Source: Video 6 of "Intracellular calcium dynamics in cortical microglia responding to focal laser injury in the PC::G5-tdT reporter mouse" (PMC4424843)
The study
The authors image microglia in the superficial cortex of living, anaesthetised mice by two-photon microscopy through a cranial window, and test how their calcium and processes behave at rest, after a small laser injury, after systemic LPS and with drugs.

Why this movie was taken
It belongs to recordings from mice given LPS under the skin 12 h earlier, filmed after a focal laser injury. Some of these mice also had bicuculline (GABA-A antagonist) put on the cortex; the text does not make clear whether this one did. Aif1(Iba1)-IRES-Cre; PC::G5-tdT microglia carry tdTomato (presumably red, constant cell marker) and GCaMP5G (presumably green, brighter when calcium rises); overlap looks yellow. Single panel. The paper says injury sites appear as a bright autofluorescent sphere, 10–15 µm. Sessions last 20 min, usually 8 s per frame; this movie's exact timing and scale are not stated.

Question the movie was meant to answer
Where and when does calcium change in the microglia of this field, and how do the cells compare with one another?

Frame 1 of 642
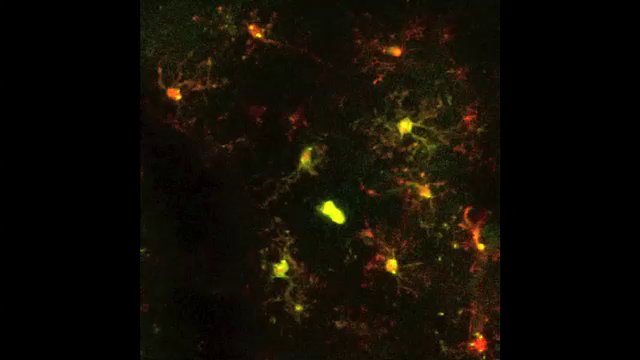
Microglia, the resident immune cells of the cortex, each hold a territory here and survey it with fine, branched processes. In other work, damaged cells release ATP and related nucleotides. P2Y12 receptors then steer microglial processes toward the wound, while purinergic receptors can also raise calcium, partly by releasing it from internal stores. This recording asks which cells and compartments show that calcium rise when LPS has already put the tissue into an inflammatory state.

The injury seems to have been made already: the intensely bright body among the cells, saturated in both channels, is probably autofluorescent damaged tissue, so its brightness should not be read as calcium. The surrounding microglia have not enclosed it. A nearly process-free zone still separates it from their arbors, although a few tdTomato-labelled fragments lie at that zone's edge.

The cells already differ. Several somata around the injury, and the branches of some, have a high GCaMP5G signal relative to tdTomato, whereas most cells farther away are dominated by tdTomato. Calcium may therefore be higher near the wound, but one frame cannot separate this from uneven reporter expression; only changes within each cell over time can. Most cells remain branched, so LPS has not made them uniformly amoeboid.

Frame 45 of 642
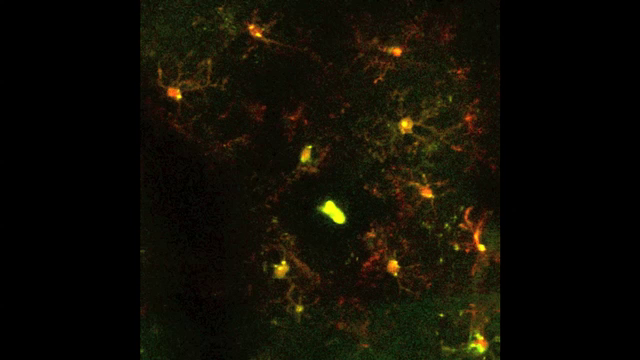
Calcium declines only modestly in the wound-bordering microglia before a much larger event begins. GCaMP5G relative to tdTomato slips by about a tenth in the soma below and to the left of the lesion during the first few images, then holds. The soma above and to the left stays high until just before the current frame, and the cell up and to the right falls unevenly, with one brief upswing. These separate courses within cells make uneven expression alone an inadequate explanation for the earlier differences, although bleaching of GCaMP5G could add to the decline.

In the current frame, GCaMP5G roughly doubles relative to tdTomato in the distant cell at the lower right corner, and diffuse signal rises through the tissue around it. The raised region ends along a straight edge that follows no cell border. Because the laser reads the field line by line, that edge probably marks the moment a sudden calcium rise began partway through the image. The rise could therefore be much wider than it looks, since the rest of the field had already been read. The haze itself may come from out-of-focus microglia or from other cells carrying the reporter.

Fine processes rearrange around the lesion, yet none visibly bridges the gap.

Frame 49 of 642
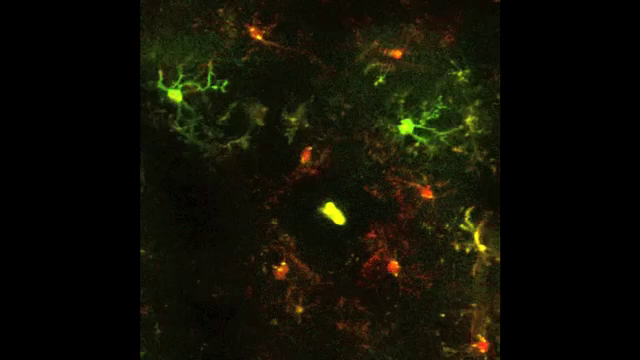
A sudden calcium event now appears in the microglia read at the start of the next scan: the cell up and to the right of the lesion, the distant one at upper left, the fragments between them and, more modestly, the cell at the right edge. GCaMP5G roughly doubles relative to tdTomato in the first two, through somata and branches whose shape does not change, so calcium release or entry across the cell probably drives the signal. The lower-right cell and its haze have already fallen back. The jump from one corner to the opposite side follows the order in which lines are read, so this is probably one field-wide event, or closely spaced bursts, lasting a few seconds.

The wound-bordering cells go the other way. The soma above and left of the lesion loses about 40% of its GCaMP5G relative to tdTomato, though it is read alongside lit branches elsewhere. The three other wound-side somata drop too, but they are read as the event fades, so a brief rise in them could be missed. The raised calcium beside the wound thus ends as the wider event fires; whether one causes the other is unknown.

A burst of neuronal network activity is one guess for the trigger. In other work with this reporter, microglia of a mouse given LPS and bicuculline fired synchronously (PMC5713335).

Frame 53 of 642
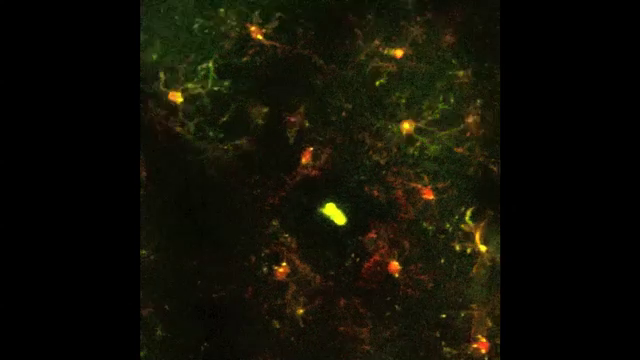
Both firing microglia clear most of their calcium rise between one image and the next. GCaMP5G drops in one step in the upper-left cell and in the cell up and to the right of the lesion, leaving tdTomato prominent in both somata. Their branches keep more of the signal: in the upper-left cell the soma has lost most of its rise while the branches still hold more than half of theirs. The processes probably recover more slowly than the cell bodies or receive calcium for longer. The likely mechanism is pumping of calcium out of the cell and back into internal stores.

As these cells recover, diffuse GCaMP5G signal rises in the upper-left corner and the cell near the top right brightens. The outermost strip there is read at the very start of each scan and looked dark in the previous image, so the late haze may be the tail of the same field-wide event rather than a new one. The top-right cell was read after that strip had ended and still showed little, so it may respond slightly later.

The microglia bordering the wound stay at their newly lowered GCaMP5G level, with tdTomato steady. The arbors keep their shape, and the gap remains open.

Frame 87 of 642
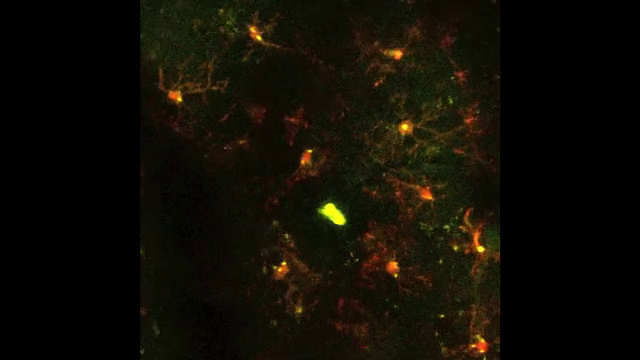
The microglia complete their return toward resting calcium, and the processes finish after the cell bodies. The branches of the upper-left cell and of the cell up and to the right of the lesion still carried GCaMP5G signal when their somata had already dropped. That signal now fades quickly and then levels off, leaving tdTomato dominant in arbors that have kept their shape. This supports slower recovery in the processes, though why they lag is unclear. The right-edge cell follows the same course, so its modest rise was probably part of the same episode. The diffuse signal in the upper-left corner also declines.

Compact spots on several somata stay bright in both channels while the surrounding cytoplasm loses GCaMP5G. They are probably autofluorescent lysosomal material rather than calcium hotspots. The bright centre of the upper-right soma is harder to assign and could include residual calcium.

No new transient appears, and the wound-bordering cells stay low in GCaMP5G without bridging the gap.

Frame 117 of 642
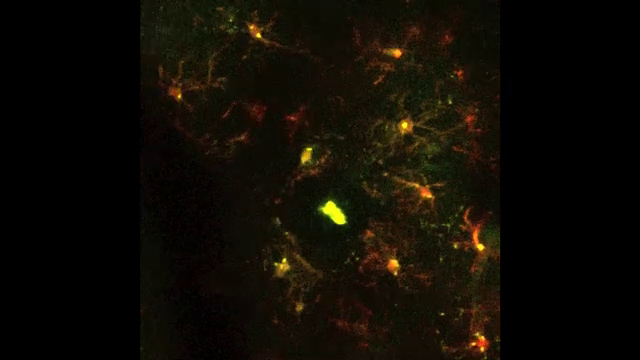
The microglia bordering the wound raise their calcium again, most strongly the one just above and to the left of the lesion and the one below and to its left. After a quiet stretch, GCaMP5G climbs over several successive images relative to a steady tdTomato signal, by more than half in the upper soma and about a third to a half in the lower one, and remains raised in the current frame. The somata to the right and below-right of the lesion rise in the same period but by only about a fifth. In the upper cell the rise is largely confined to the soma, and the branches reaching toward the wound stay dominated by tdTomato. The lower cell's nearby branches may share its rise more weakly. This compartment difference points to calcium release or entry near the cell body, though weak signal in thin processes could hide a smaller rise.

This differs from the earlier field-wide event: it is slow, limited to the wound's border, and not accompanied by haze. The upper-left cell and the one up and to the right of the lesion do not join in; the upper-left soma dims in both channels, which suggests a focus change. A local signal such as ATP from the injury could recruit the border cells together. No process visibly bridges the gap.

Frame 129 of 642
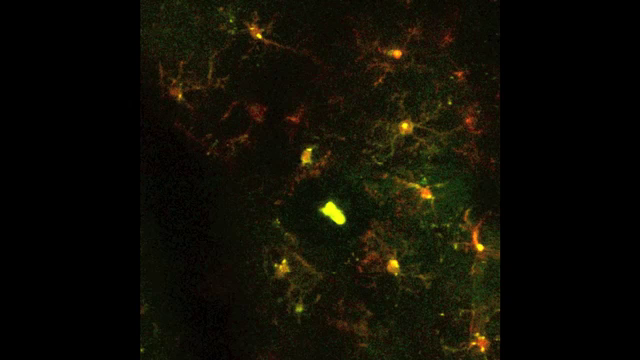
The wound-bordering microglia reach their calcium peak, and then a second sudden event begins across the field. GCaMP5G relative to tdTomato climbs further in all four wound-side somata. In the current image it then jumps along another straight edge at about the level of the cell to the right of the lesion, with no matching tdTomato change. Everything read after that edge gains diffuse signal, most strongly on the right, so calcium again probably rose suddenly partway through a scan. Haze with no clear tdTomato outline may come from out-of-focus microglia or from other cells carrying the reporter.

The cells read after the onset respond unequally. The right-hand and below-right somata rise further, with branches and a small spot beside the right-hand soma brightening, and a small body beneath the below-left cell brightens too. The below-left soma instead weakens slightly. The above-left soma, read just before the edge, has already begun to fall, so its decline may start before the wider event or merely coincide with it. These compartments do not follow one common time course, although a shared trigger is likely. The gap stays unbridged.

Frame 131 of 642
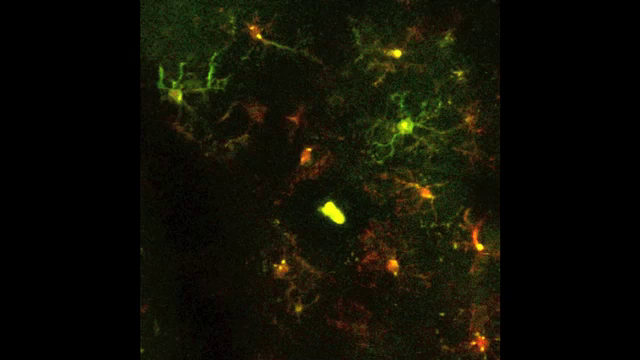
The second field-wide calcium event continues into the lines read next, and the same two microglia, the upper-left cell and the one up and to the right of the lesion, light up again. GCaMP5G jumps through their somata and branches. In the upper-left cell the branches respond most strongly relative to tdTomato, while the soma's centre keeps more tdTomato. The cell near the top right rises clearly in both soma and branches, and nearby fragments, the long process of the cell above the upper-left one and the haze in the upper-left corner brighten too. The repeat makes coincidence unlikely and favours a shared trigger such as a burst of network activity. These cells stand out partly because they are read while the event is at full strength.

Microglia bordering the wound again move the opposite way. GCaMP5G relative to tdTomato falls by about a third in the above-left soma and a fifth in the below-left and below-right ones, and less in the right-hand one. This is the second time that raised calcium beside the wound ends as the wider event fires, which strengthens the link without showing its direction. A uniform imaging change cannot explain opposite movements. The haze right of the lesion has partly faded. The arbors hold their shape, and the gap stays unbridged.

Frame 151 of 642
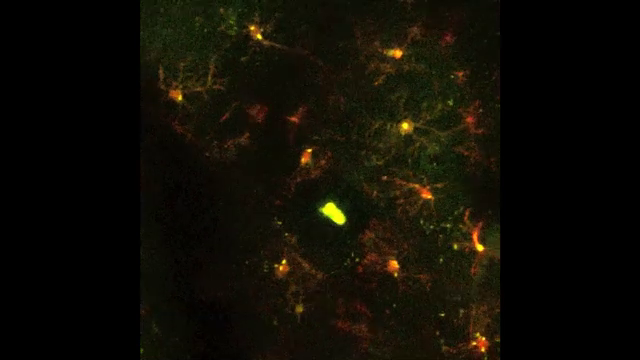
The second field-wide calcium event ends, and the microglia that carried it recover together. GCaMP5G drops in one step in the upper-left cell and the cell up and to the right of the lesion, and tdTomato shows through arbors that keep their shape. Most of the branch signal falls in the same step as the soma, and only a weaker remnant fades over the following images, so the lag in the processes is less marked than after the first episode. The upper-right cell keeps more GCaMP5G relative to tdTomato than its partner, as it did before the event, so it probably rests at a higher level rather than clearing calcium more slowly; different reporter levels could look the same.

Nearby fragments and the top-right cell, including its soma, drop in parallel, suggesting they shared the episode. The upper-right soma's compact centre stays bright, favouring autofluorescence over residual calcium.

Among the wound-bordering cells, the right-hand one continues down gradually, while the other three stay near their lowered level. The gap remains unbridged. Whatever synchronised the field was probably brief, since no cell holds the rise.

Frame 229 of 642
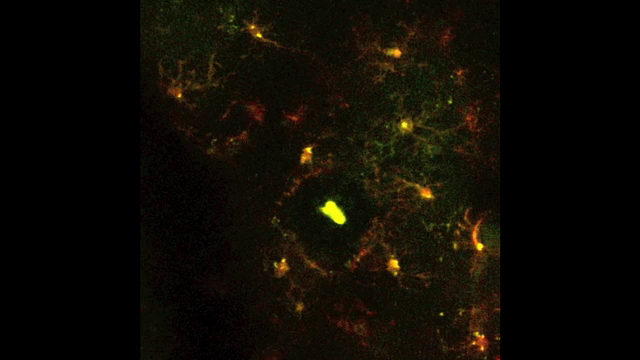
Microglia around the wound now pair staggered calcium rises with process reorganisation. The somata above-left and below-left of the lesion gain GCaMP5G relative to tdTomato first, the below-right one follows, and the right-hand one comes last. All four peak within a few images of one another and have largely or partly fallen back by the current frame: the below-left soma is back at its starting level, while the others keep some of their rise. Steady tdTomato and the differing time courses argue for separate cellular responses. Unlike the two earlier rises at the wound's border, this one fades gradually, with no field-wide event to end it.

Meanwhile, their processes gather along the edge of the process-free zone. The above-left cell's become a beaded arc, and the below-right cell's broad arbor condenses into a band facing the wound, about a tenth nearer the lesion than before. ATP sensed through P2Y12 could guide them; P2Y12 is the main receptor for this directed movement in other work (PMC5713335). Whether calcium drives it here is unclear.

The cell up and to the right of the lesion behaves differently. A branch system on its wound-facing side, probably its own, brightens in GCaMP5G, stays raised, then partly fades. Its soma barely changes, suggesting calcium confined to processes.

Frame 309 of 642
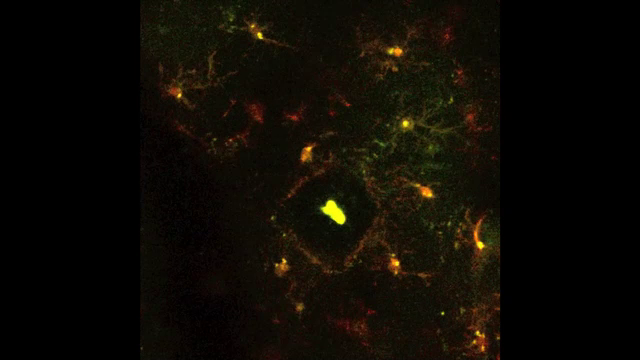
The microglia build their partial shield and begin to carry it inward while calcium in the wound-bordering cell bodies settles. Below the lesion, beaded processes tighten into thin, nearly continuous bands that move about a tenth closer to it, and above-left they straighten into a slimmer arc. On the right, fine branches from the nearest cell, and probably from the cell up and to the right, gather into a looser border that does not yet advance. The processes therefore do not stop at one fixed line, so they are probably still extending along an attractive gradient. In other work, such directed extension depends mainly on P2Y12 (PMC5713335).

A small microglial body beneath the below-left cell fires on its own. After a weaker rise earlier in the interval, its GCaMP5G more than doubles relative to tdTomato in soma and processes, then falls most of the way back by the next image. No neighbour responds and no haze appears, so this brief transient is local, unlike the field-wide events.

The below-right soma returns to its resting GCaMP5G level early, while its processes still condense. Sustained somatic calcium therefore does not seem necessary for this stage, though local calcium in processes could be missed. The upper-right cell keeps a GCaMP5G-rich arbor, whose wound-facing branches rearrange toward the rim.

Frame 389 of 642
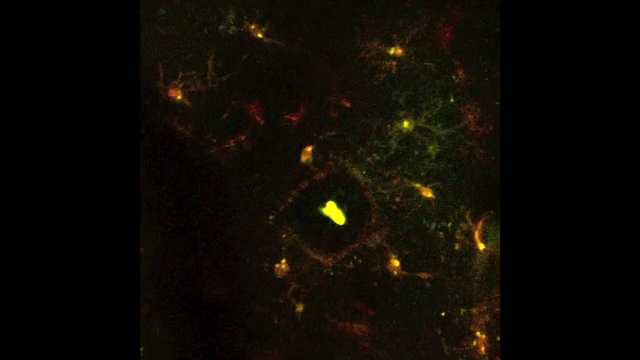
The microglia around the wound close most of the gaps in their shield, so separate fronts become a nearly continuous ring. The two bands below the lesion meet at its lower edge, and the processes on the right tighten into a thin, curved border. Up and to the right, scattered GCaMP5G-rich segments gather into a band that joins the above-left arc. The left side stays patchy. The ring also edges inward by several per cent to a tenth where its rim can be followed, while the somata stay in place, so the processes both spread sideways and advance.

Brief calcium signals appear within the shield itself. A segment of its upper-right rim brightens in GCaMP5G for about one image, and a stretch of the lower rim follows as the first fades, while tdTomato shows no matching flash. These suggest local calcium in single processes or tips, although each is small and close to the noise. In LPS-treated mice in other work, most transients were confined to processes (PMC5713335).

Several cells probably share the rim. Its upper-right stretch has more GCaMP5G relative to tdTomato than the rest, matching the arbor of the cell beyond it.

The wound-bordering somata show no clear new calcium rise, and the two cells that carried the early events stay quiet. Closure therefore proceeds without cell-wide transients, but not without local ones.

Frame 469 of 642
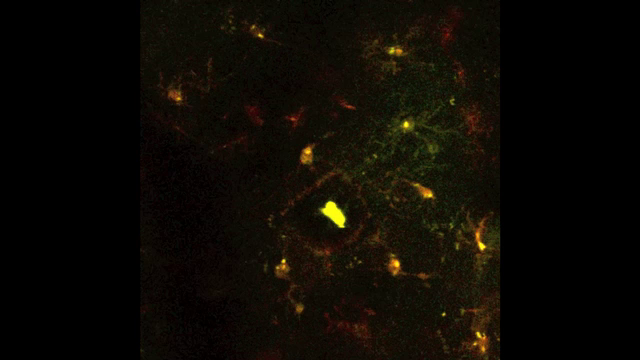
The nearest right-hand microglia fires a calcium transient confined to one of its processes while the shield tightens. GCaMP5G first appears as a spot at the process's far end, on the side toward the wound, then extends along it to the soma's edge and is gone within a few images. tdTomato in that process does not change, and the soma's GCaMP5G barely rises. The signal therefore starts in a process and fails to become cell-wide, as expected from a local stimulus. In LPS-treated mice in other work, more than 80% of transients stayed in processes (PMC5713335).

The ring moves in faster than before. Its right and lower-right fronts come about a fifth closer to the lesion, the lower and above-left fronts about a sixth, and the lower-left front least, so its angular outline rounds off. The neighbouring somata hold their positions and tdTomato signal, so a focus change is unlikely to explain most of the shrinkage; processes are probably extending or being pulled inward, perhaps along a nucleotide gradient. The dark zone is thus not closed to them.

No wound-bordering soma shows a clear sustained calcium rise during this contraction, and the upper-left cell and its partner do not flare again. The upper-right cell keeps its GCaMP5G-rich arbor. Tightening proceeds without cell-wide transients, but local ones accompany it.

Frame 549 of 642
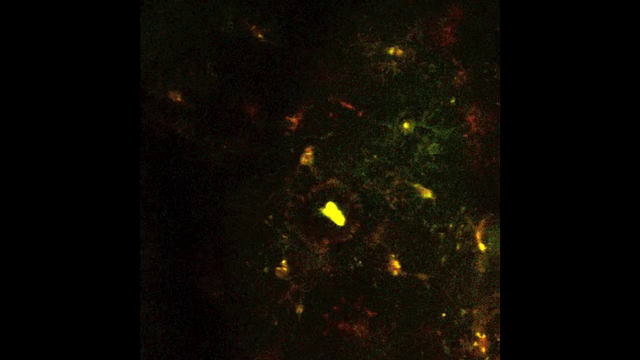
The below-left microglia fires a calcium transient while the shield continues to tighten. GCaMP5G relative to tdTomato rises by about a quarter in its soma, stays up for several images, then fades toward its earlier level. Its wound-side neighbours do not share the rise, so this is a response of one cell rather than of the ring as a whole.

The lower and upper-right fronts now draw in most, by about a fifth to a third, while the right, lower-right and above-left fronts move about a tenth to a fifth and the lower-left front lags. The result is a smaller, rounder ring around the lesion. The somata stay in place while the cell above-left shows a process reaching toward the rim, which favours extending processes over migrating cells. The left side remains faint and poorly defined.

The upper-left microglia lose visible branches and dim in both tdTomato and GCaMP5G, so this is not evidence of falling calcium. Somata beside the wound keep most of their tdTomato over the same period, so the loss is uneven across the field and probably reflects a tilt or focus change there more than bleaching.

The nearest right-hand soma ends with more GCaMP5G relative to tdTomato, possibly the start of a calcium rise, but the change is too recent to judge.

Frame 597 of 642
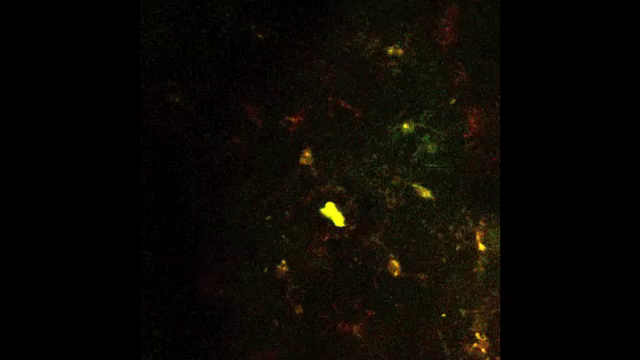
The microglia up and to the right of the lesion fires another cell-wide calcium transient, and the nearest right-hand cell rises with it. GCaMP5G roughly doubles relative to tdTomato in the upper-right soma and increases in its branches. In the same image the right-hand soma, which had been edging upward, gains about a third, then falls back within a few images. The other wound-side somata do not respond, and no haze or straight edge crosses the field, so this looks like a local episode shared by neighbours rather than another field-wide event. ATP or a calcium signal passed between nearby cells is one guess. The upper-left cell is too dim in both channels to judge.

The upper-right soma takes several images to recover and its branches fade over the same period, so the slower recovery of processes seen after the first event is not repeated here. Near the end of the interval this cell rises again, more weakly and briefly, and the soma-like body just below it gains GCaMP5G relative to tdTomato.

The shield draws in slightly further, its upper and right sides coming closer to the lesion. It then fragments and fades along with many somata, so drifting focus or falling signal probably explains its apparent break-up better than process withdrawal does.

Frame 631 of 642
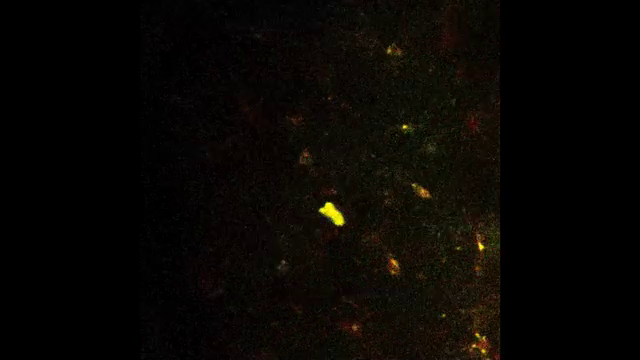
The microglia up and to the right of the lesion finishes its second, weaker calcium rise, and no other cell visibly takes over with a clear transient. GCaMP5G in its branches and the soma-like body just below it fades gradually relative to tdTomato, until little more than the soma's compact bright centre remains. Some of this is probably calcium returning to rest, but the final loss comes as tdTomato also falls across the field, so its recovery time cannot be read cleanly.

The wound-side somata keep their positions and show no sustained GCaMP5G rise relative to tdTomato. The nearest right-hand cell only fluctuates, and the below-left soma almost vanishes in both channels, more likely from focus drift or bleaching than from a calcium change or cell death.

A faint tdTomato-rich arc stays close above the lesion while the rest of the shield becomes hard to trace, so further closure cannot be judged. The lesion is saturated in both channels, so its steady brightness cannot show whether imaging conditions have stayed constant.

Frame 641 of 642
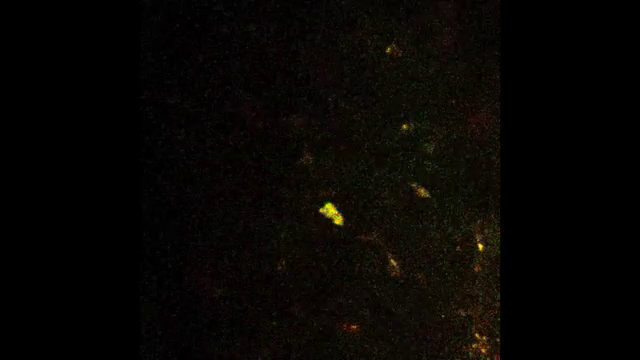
No microglial cell shows a new calcium rise as the recording ends. The soma centre up and to the right of the lesion weakens a little further, but the wound-side somata lose GCaMP5G and tdTomato together, and even the lesion dims out of saturation. The shared loss therefore says more about falling signal or drifting focus than about calcium returning to rest.

The below-right microglia still appears to direct a process toward the wound. As its soma narrows and dims, a thin, tdTomato-labelled strand remains traceable from its wound-facing end toward the lesion. It lies where a more diffuse process already ran as the interval began, so it is probably an existing process seen at a slightly different focus rather than new outgrowth. This suggests that at least this cell has not withdrawn from the injury. The arc above the lesion is now barely traceable, leaving the shield's final state, and any calcium signals in its fine processes, unresolved.

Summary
Microglia survey the cortex with fine processes. In other work, P2Y12 guides these processes toward injury, and a P2 receptor blocker greatly reduces microglial calcium transients (PMC5713335). Here GCaMP5G, read against tdTomato, starts high in several cells near the wound. Two sudden events then cross the field (frames 45–53 and 127–133), each caught partway through a line-by-line scan. They light the lower-right, upper-left and upper-right cells and diffuse tissue signal for a few seconds, and each time raised calcium in wound-bordering somata collapses. Those somata rise slowly before the second event and again, staggered, at about frames 171–230. Processes gather into a ring that is nearly continuous by 389 and moves inward throughout, ending roughly a third to a half closer to the lesion on its traceable sides by 549 than at 229, while somata stay in place. This probably shields healthy tissue. Local transients accompany it: a small cell at 293, the rim at about 367–371, one process at 401–411 and the below-left soma at about 495–513. The upper-right and nearest right-hand cells rise together near 559. Falling signal or drifting focus then hides the ring's final state. The file holds about 150 separate images, which fits the paper's 20 min at 8 s per image.

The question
The movie answers this in part. Calcium changes take at least three forms: brief field-wide events, slower rises in wound-bordering somata, and local transients in single cells or processes. The upper-right cell is the most active, joining both field-wide events and firing again later. Distance from the lesion matters, but not simply: during the field-wide events wound-bordering cells mostly lose calcium while others gain it. Reading order limits comparison within those events, because a cell read just before or after one would look silent. Out-of-focus haze and signal loss after about frame 597 remain unresolved. Without a pre-injury baseline, a matched mouse not given LPS or known drug status, the movie cannot assign these events to injury, LPS or bicuculline.

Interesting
Two field-wide calcium events start abruptly and raise diffuse signal as well as single cells (frames 45–53, 127–133). I am confident of the events and fairly confident that the straight edges mark their onset. The cause is unknown. A network burst is my guess, because synchronous microglial calcium was reported in a mouse given LPS and bicuculline (PMC5713335). Faster imaging with a neuronal calcium sensor or field recording, with and without tetrodotoxin, would test it.

Raised calcium beside the wound collapses both times the wider event fires, but a later rise without such an event fades gradually. I am sure of the timing, not of a causal link; in the second event one soma began to fall before the onset edge reached it. Triggering bursts during a wound-side rise would test this.

The ring fills in and contracts while somatic calcium stays mostly quiet (frames 229–549), yet processes flash locally. Sustained somatic calcium may be unnecessary for shielding, while local calcium could still help. I am confident the ring forms and moves inward, partly because nearby somata keep their position and tdTomato until about 540. Z-stacks, calcium buffering in microglia and P2Y12 block would separate these. Branches outlasted somata clearly after the first event, weakly after the second and not after the rise near 559, so slower recovery in processes is not a general rule here.

